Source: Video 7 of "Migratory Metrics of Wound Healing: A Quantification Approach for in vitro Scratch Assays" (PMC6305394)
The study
The authors combine the scratch assay with live imaging of cultured cells, mainly ovarian cancer lines. They measure displacement, velocity and number of nearest neighbours, to tell individual from collective cell migration under different media conditions and added factors.

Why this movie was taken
It is the TGFβ condition for A4, a human high-grade serous ovarian adenocarcinoma line; companion movies show A4 without serum and with serum. A confluent monolayer, kept serum-free for 24 h, was scraped in a straight line with a pipette tip. TGFβ (10 ng/mL) was then added, with mitomycin C (10 µg/mL) to block cell division. Single greyscale panel; no fluorescent marker is mentioned for this movie. The protocol gives a 10X objective and one image every 30 min; the printed clock runs from 0 to about 16 h. The scale bar is marked 0 to 500 µm. The printed label reads "A4 - TGFb".

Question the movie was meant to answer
How do A4 cells at and behind the scratch edges behave over time in the presence of TGFβ?

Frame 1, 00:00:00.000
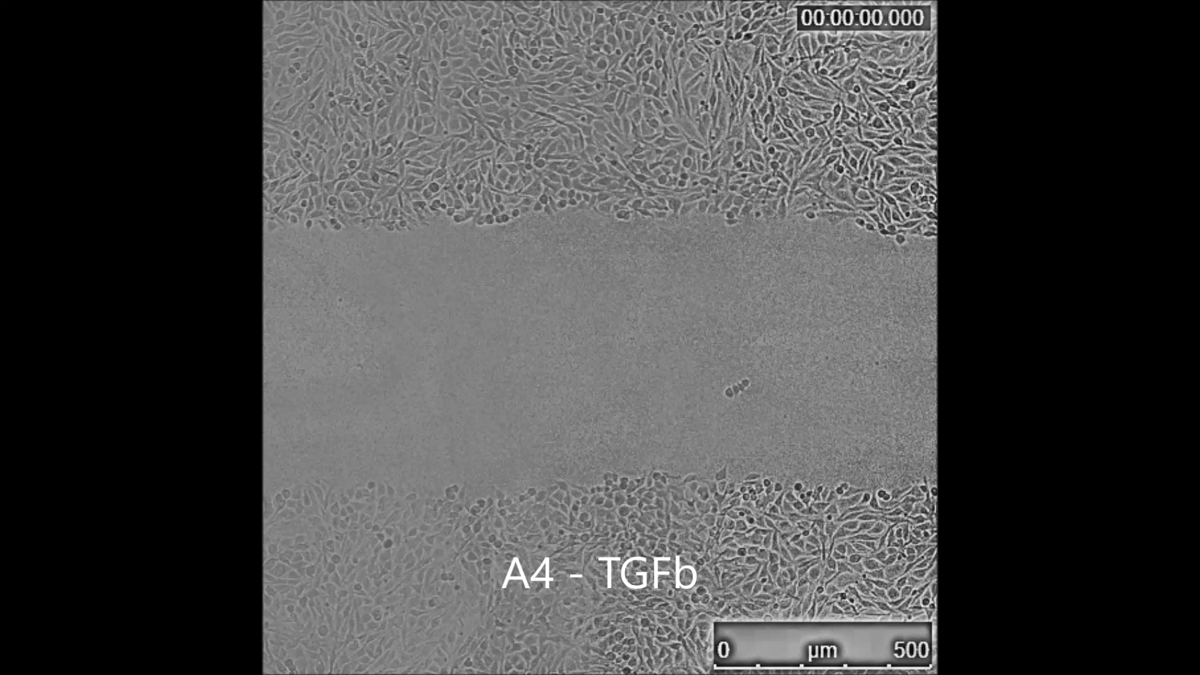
Two sheets of A4 ovarian carcinoma cells now face each other across bare substrate about 600 µm wide, freshly stripped by the pipette tip. Border cells have lost neighbours on one side, and in cultured sheets generally that free edge releases contact inhibition, so Rac-driven lamellipodia can form toward the open space while integrin adhesions and actomyosin supply traction. Whether followers are towed along depends on how firmly cadherin junctions hold cells together. TGFβ, acting through its receptors and SMADs and through faster non-SMAD routes, can loosen those junctions and promote mesenchymal, single-cell migration in other carcinoma cells. Mitomycin C blocks division, so any filling of the gap should come mostly from movement and spreading, and the serum-free medium leaves TGFβ as the main added stimulus.

At time zero the migratory response has not visibly begun. Behind the edges the cells are densely packed, and many are already spindle-shaped and locally aligned, so elongation alone cannot later be credited to TGFβ. Along both margins many cells are rounded, probably damaged or partly detached by the scrape, and few extend clear protrusions into the gap. One small cluster of round cells sits isolated there, probably left behind or resettled after scraping.

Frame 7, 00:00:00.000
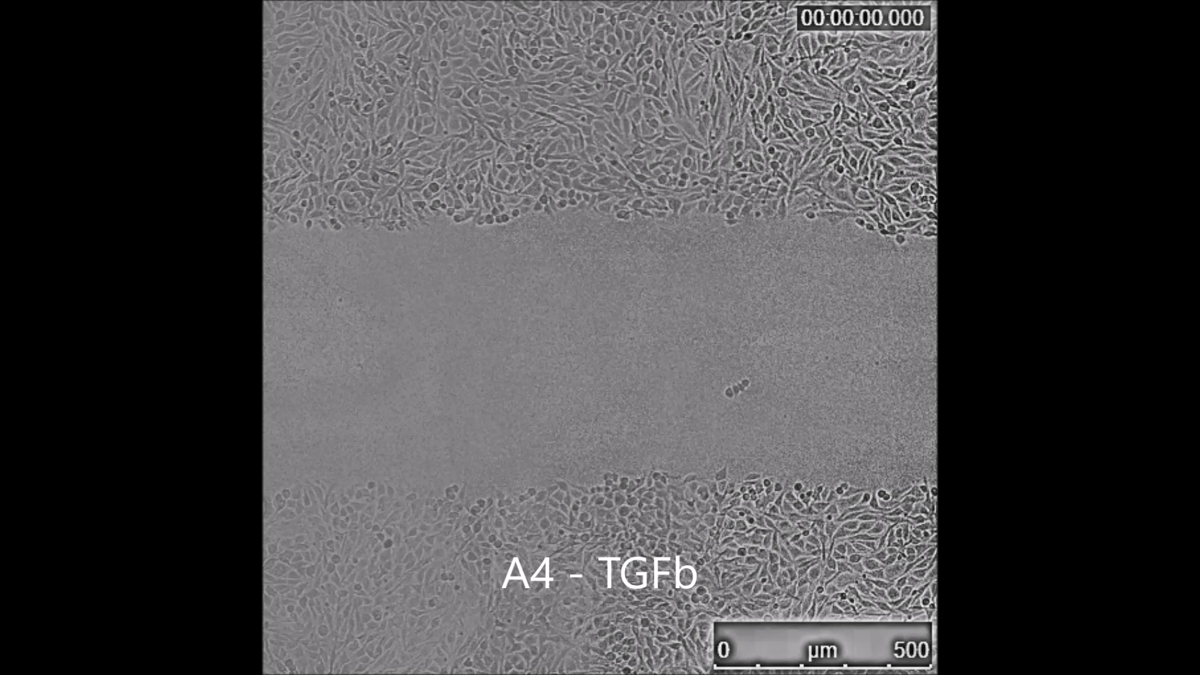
The A4 sheets have not visibly changed: the clock still reads zero, and the border cells, the packed spindle cells behind them and the isolated cluster in the gap all keep the same shapes and positions. This is the same starting moment held on screen, so no biological time has passed. The stillness therefore says nothing about a lag before migration, about how quickly TGFβ acts, or about whether the rounded cells at the margins will respread or die. It leaves the time-zero state as the baseline against which the first protrusions and any advance of the edges should be judged.

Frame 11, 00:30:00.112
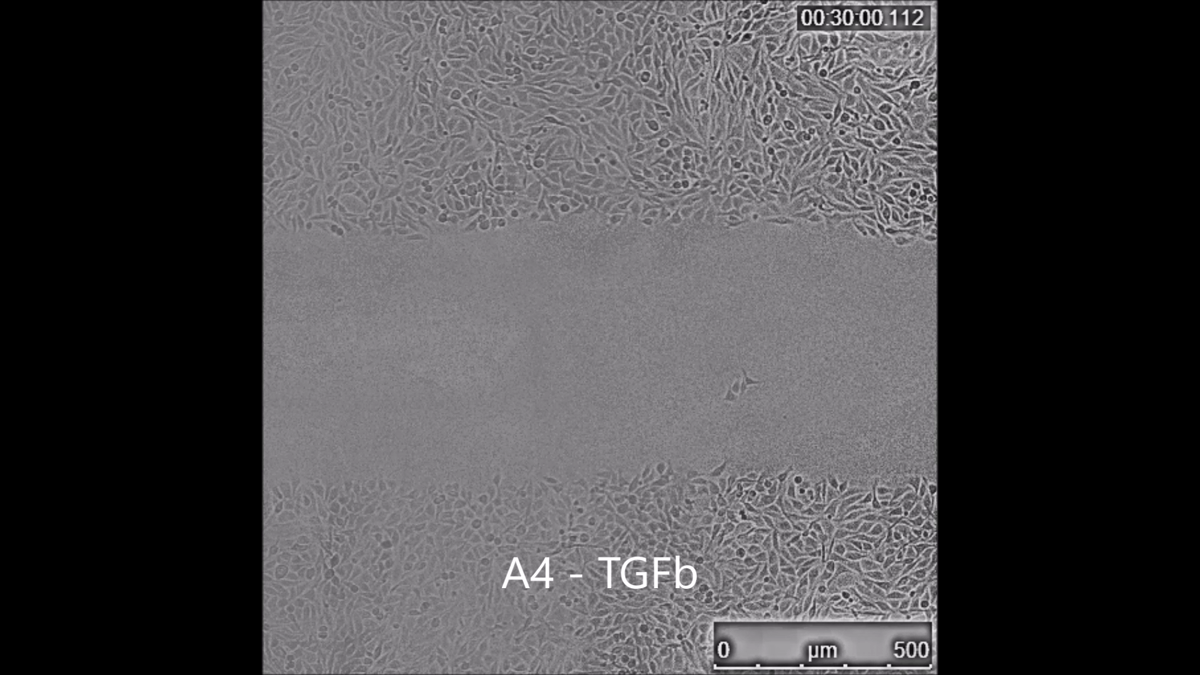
The A4 cells are re-spreading onto the exposed substrate, a recovery of adhesion that comes before any real closure. Along both margins many of the rounded cells have given way to flattened, angular or spindle-shaped ones, and a few border cells of the lower sheet now point short processes into the gap. The isolated cluster, a row of four cells, has begun to flatten in place and its outermost member has put out pointed protrusions, so re-spreading does not need contact with the sheet. I earlier called the rounded margin cells probably damaged; many were evidently viable and only temporarily rounded.

New integrin adhesions and Rac/Arp2/3-driven actin growth probably power this. Half an hour is short for a SMAD-driven transcriptional programme to reshape cells, though faster non-SMAD TGFβ signalling could contribute; recovery from scraping alone could also explain it. The sheets have gained at most some 10–20 µm in places, much of it probably spreading, and some upper border cells lie along the edge rather than pointing outward, so directed migration is not yet established.

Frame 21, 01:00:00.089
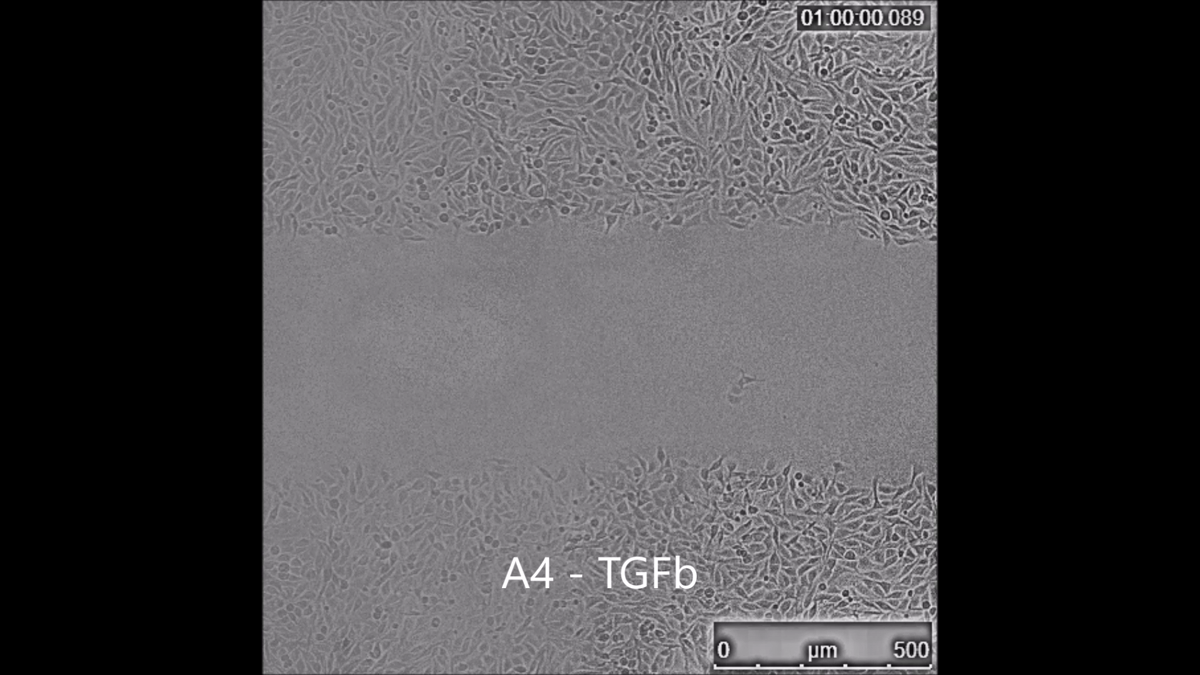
The A4 border cells are moving from re-spreading to polarised protrusion, and the two margins are not responding equally. Many cells along the lower margin have become spindle-shaped or triangular, with pointed processes directed into the gap, and the foremost have gained roughly 20–40 µm. The isolated cells have stayed in nearly the same place, so this advance is real displacement and extension, not drift of the field. The upper margin has barely moved, although a few of its border cells now also point outward. Both sheets share the same TGFβ-containing medium, so the asymmetry probably reflects local scrape damage, packing or prior cell alignment.

The lower edge is turning ragged, as individual cells reach out to different extents while their bases stay in the crowd. That suggests weak coordination between neighbours, but it is too early to call it single-cell migration. In the gap, two of the four isolated cells have changed from angular to smoother, rounded outlines while the other two keep pointed processes, so protrusions are being remodelled there without net travel.

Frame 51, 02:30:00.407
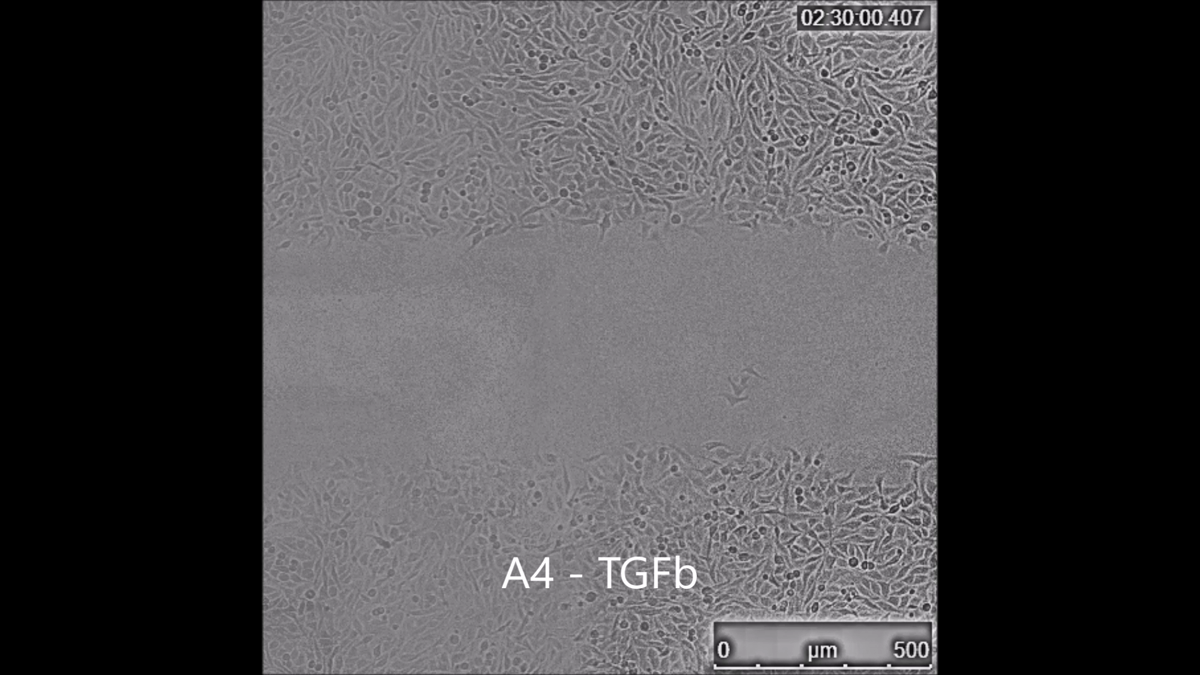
The A4 border cells on both sides are now testing the open substrate, with more protrusion and turning than net advance. The upper sheet, which lagged at one hour, has joined in: a pair of spindle cells and several triangular cells reach into the gap, with tips gaining roughly 10–30 µm, although its border as a whole shifts less than 10 µm. The earlier asymmetry therefore looks more like a delay than an inability to respond. The lower front has added some 10–20 µm in most places, and a few of its leading cells now lie along the edge, suggesting that polarity is not yet persistent.

Some cells are also dividing. At the lower front three neighbouring cells are round at 1:30, all three are tight pairs at 2:00, and their halves begin to flatten by 2:30, as mitosis followed by re-spreading would look; at least one more pair forms elsewhere on that front. Mitomycin C crosslinks DNA, so cells already past replication may still finish mitosis, and my assumption that division was blocked needs softening.

In the gap, the smooth cells have become angular again and all four look more distinct, yet they have hardly travelled. Spreading and protrusion therefore do not by themselves yield directed migration here. The border cells remain largely attached to the crowd, so TGFβ-induced scattering is not evident.

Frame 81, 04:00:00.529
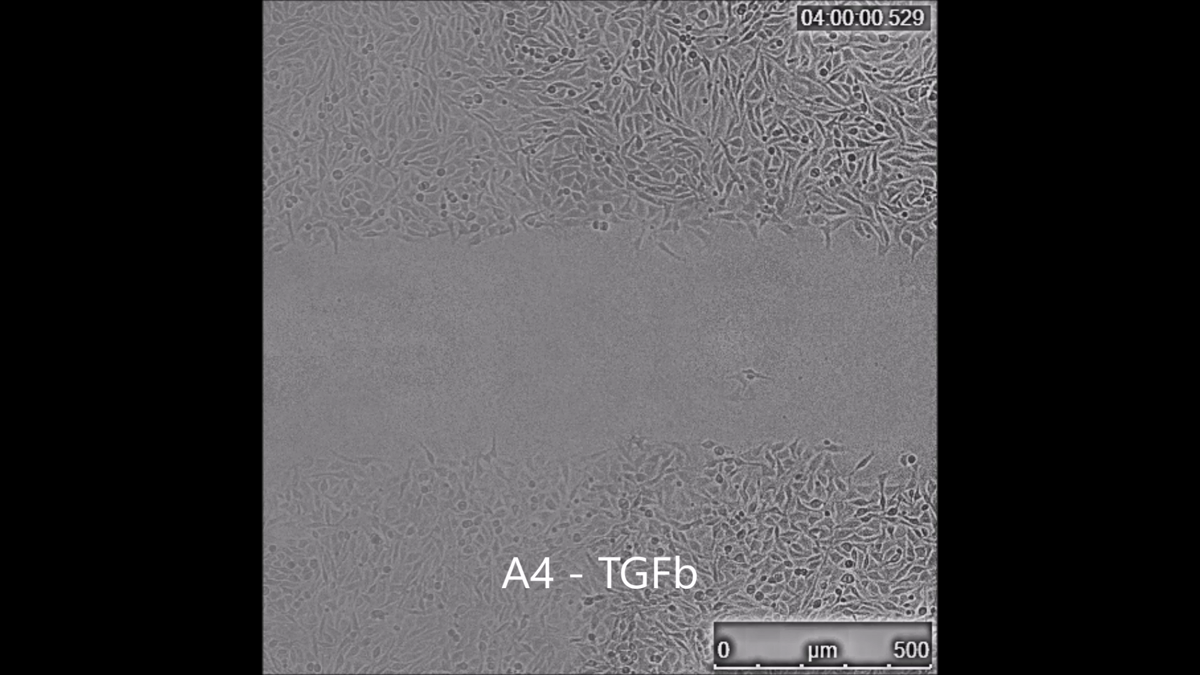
The A4 fronts are still advancing unevenly, and the first cells are leaving the crowd. One spindle cell slides off the upper margin by 3:30, and at 4:00 its body lies clear of the sheet with its tip roughly 70 µm beyond the edge. Another upper spindle, still attached, reaches about 50 µm ahead, and one stands nearly free of the lower sheet; elsewhere tips gain roughly 20–40 µm while most of both borders lags. This hints at individual migration, compatible with TGFβ-weakened junctions, but free-edge cells in a loosely cohesive line could do the same untreated.

Division continues among the border cells. At the lower front, an elongated cell rounds up and becomes a tight pair by 3:30; at the upper margin, one round cell becomes a pair by 3:00 that then flattens, and another has just paired at 4:00.

In the gap, the isolated cells have drawn together around a compact body with several processes, with little net travel, so contact or contraction outweighs dispersal there.

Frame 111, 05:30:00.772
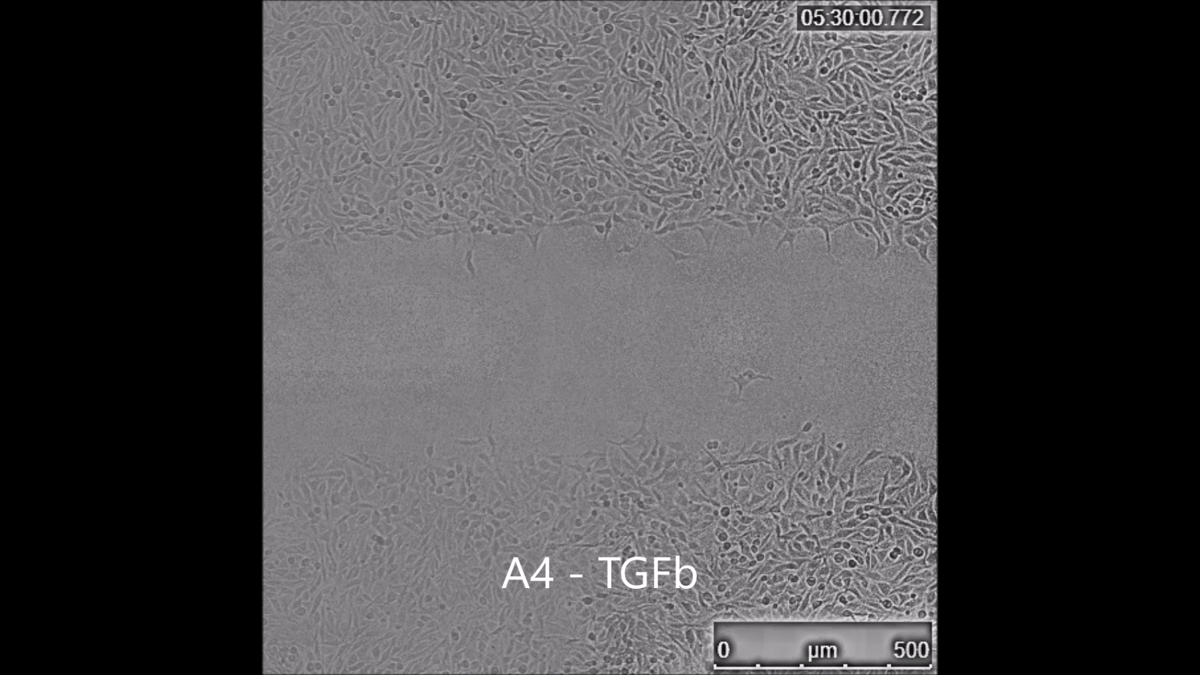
A few A4 cells are now breaking away as individuals while most of the front stays put. One spindle-shaped body has left the upper margin, its rear separated from the sheet by some 30 µm and its tip roughly 90 µm out, and no follower is being towed behind it. This is the clearest departure so far, consistent with weak cadherin coupling, though TGFβ's share remains unknown; its outline is slightly lobed, so two closely apposed cells cannot be excluded.

Leaving the crowd does not guarantee persistence. The two cells that led the upper front earlier pointed into the gap, then flattened and turned sideways, gaining little ground. Another border cell holds a long process in place throughout, probably adhering without enough traction or rear release to move. At the lower front, new tips reach forward, while cells behind align in a curved chain around a small bare patch, so some contact between neighbours survives.

The rounded pair at the upper margin has begun to re-flatten, supporting residual division. The isolated cluster in the gap reshapes its processes but still barely travels.

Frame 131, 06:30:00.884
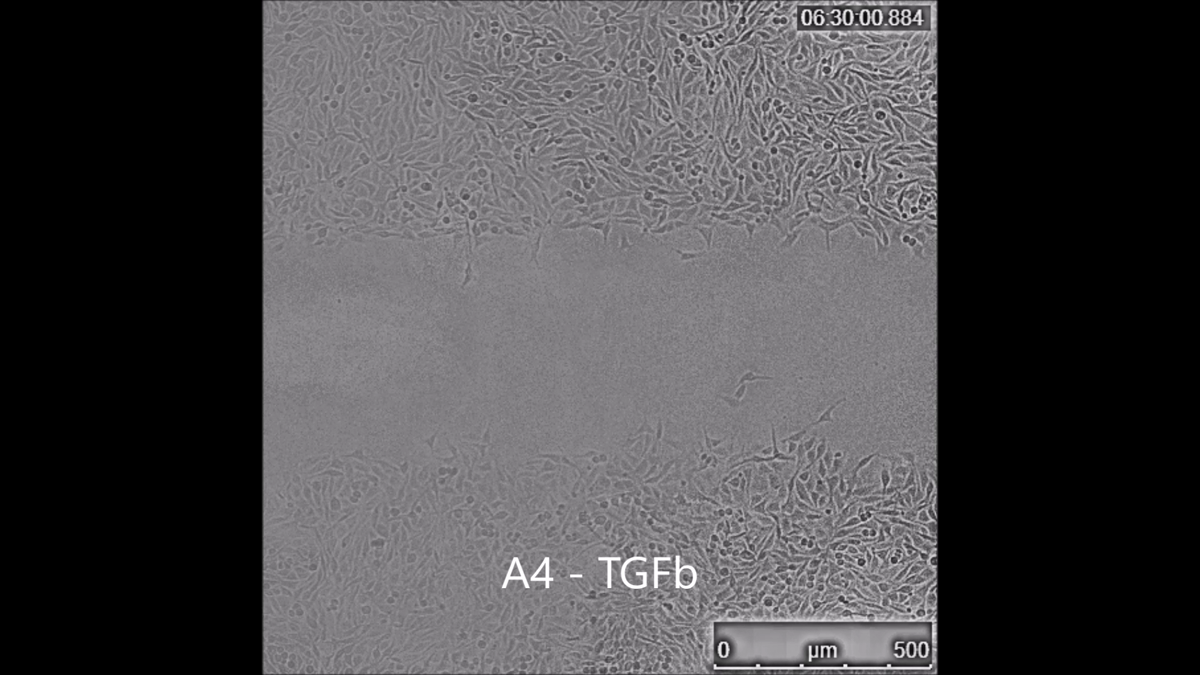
The A4 cells are now moving out singly and in loose files, while most of each border holds its place. At the lower front, a round cell perched on the margin spreads into a triangle, then a spindle, and its body travels roughly 50 µm in the hour; a thin tail runs back toward an elongated cell just behind it. The earlier upper escapee gains about 30 µm at its tip, but a sheet cell now sends a long process almost to its rear, so my "no follower" reading needs softening. Such contacts could be residual adhesions, or followers using the leader's path; TGFβ's share remains unclear.

The isolated group, previously drawn together, stretches into an end-to-end chain without leaving its spot, probably by traction pulling against retained contacts.

At one end of the upper margin a cell rounds and becomes a tight pair within the hour, so division probably still continues.

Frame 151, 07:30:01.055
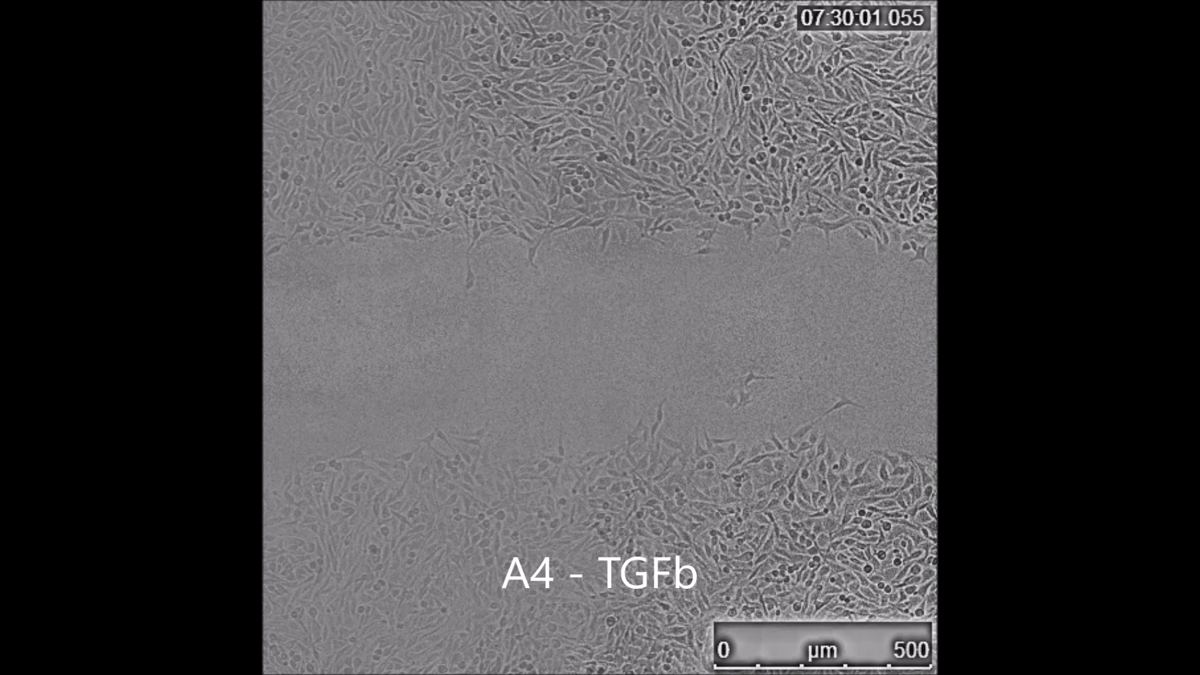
The A4 cells that left the crowd are losing direction, while division continues deep in the sheet. The lower leader turns almost parallel to the wound: its body travels about 35 µm, mostly sideways, as its tail stretches back toward the border. The upper escapee shortens and gains only about 10 µm, and a spindle cell just off the upper margin slides about 35 µm alongside it. Freedom from neighbours thus gives motility without reliable steering. Midway along the lower front, by contrast, a spindle cell backed by close neighbours pushes its tip about 45 µm forward, so crowding or contact behind it may help hold polarity outward.

Behind the upper margin, one large round cell becomes a pair that begins to flatten within the hour, and at least two others become pairs. This strengthens the case for mitosis and shows it is not confined to the edge; incomplete mitomycin block or cells already past S phase could explain it.

The isolated group folds its chain again without travelling.

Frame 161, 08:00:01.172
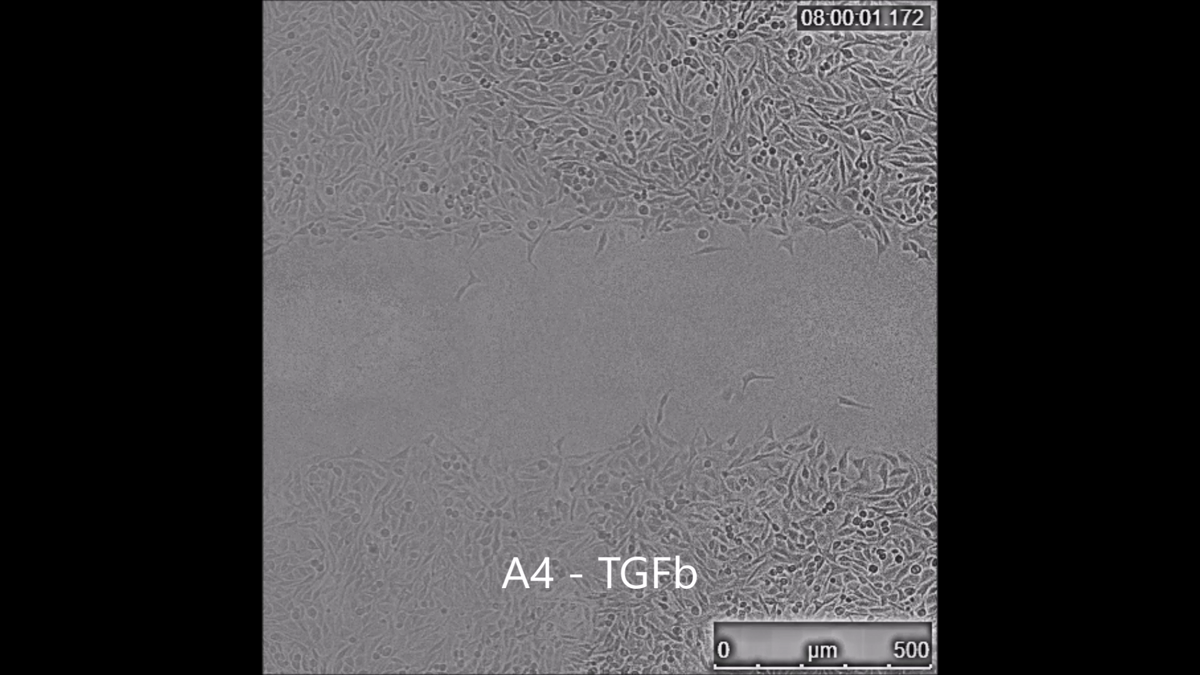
The A4 leaders are thinning their links to the sheet without gaining direction. The lower leader's long tail toward the border has faded to faint traces at both ends, and its body is a compact spindle, yet it gained only about 20 µm, mostly parallel to the wound; thinning fits rear adhesions yielding to actomyosin pull, but release is not yet clear. The upper escapee stands clear of the process behind it and now shows two parts, a dark oblique front body and a broader triangular rear, for about 20 µm of outward tip advance. It may be two apposed cells rather than one. The midway lower cell, with a second spindle pressed end to end behind it, pushes its tip about 25 µm outward, again favouring contact-supported polarity. Elsewhere on that front, some extended processes have withdrawn.

At the upper margin, a flattened border cell has rounded up, probably entering mitosis, though detachment is possible. Nearby, two closely apposed cells spread into pointed shapes and separate, perhaps as daughters. In the gap, one member of the isolated group rounds and looks apart from the stretched one, so those contacts may be loosening.

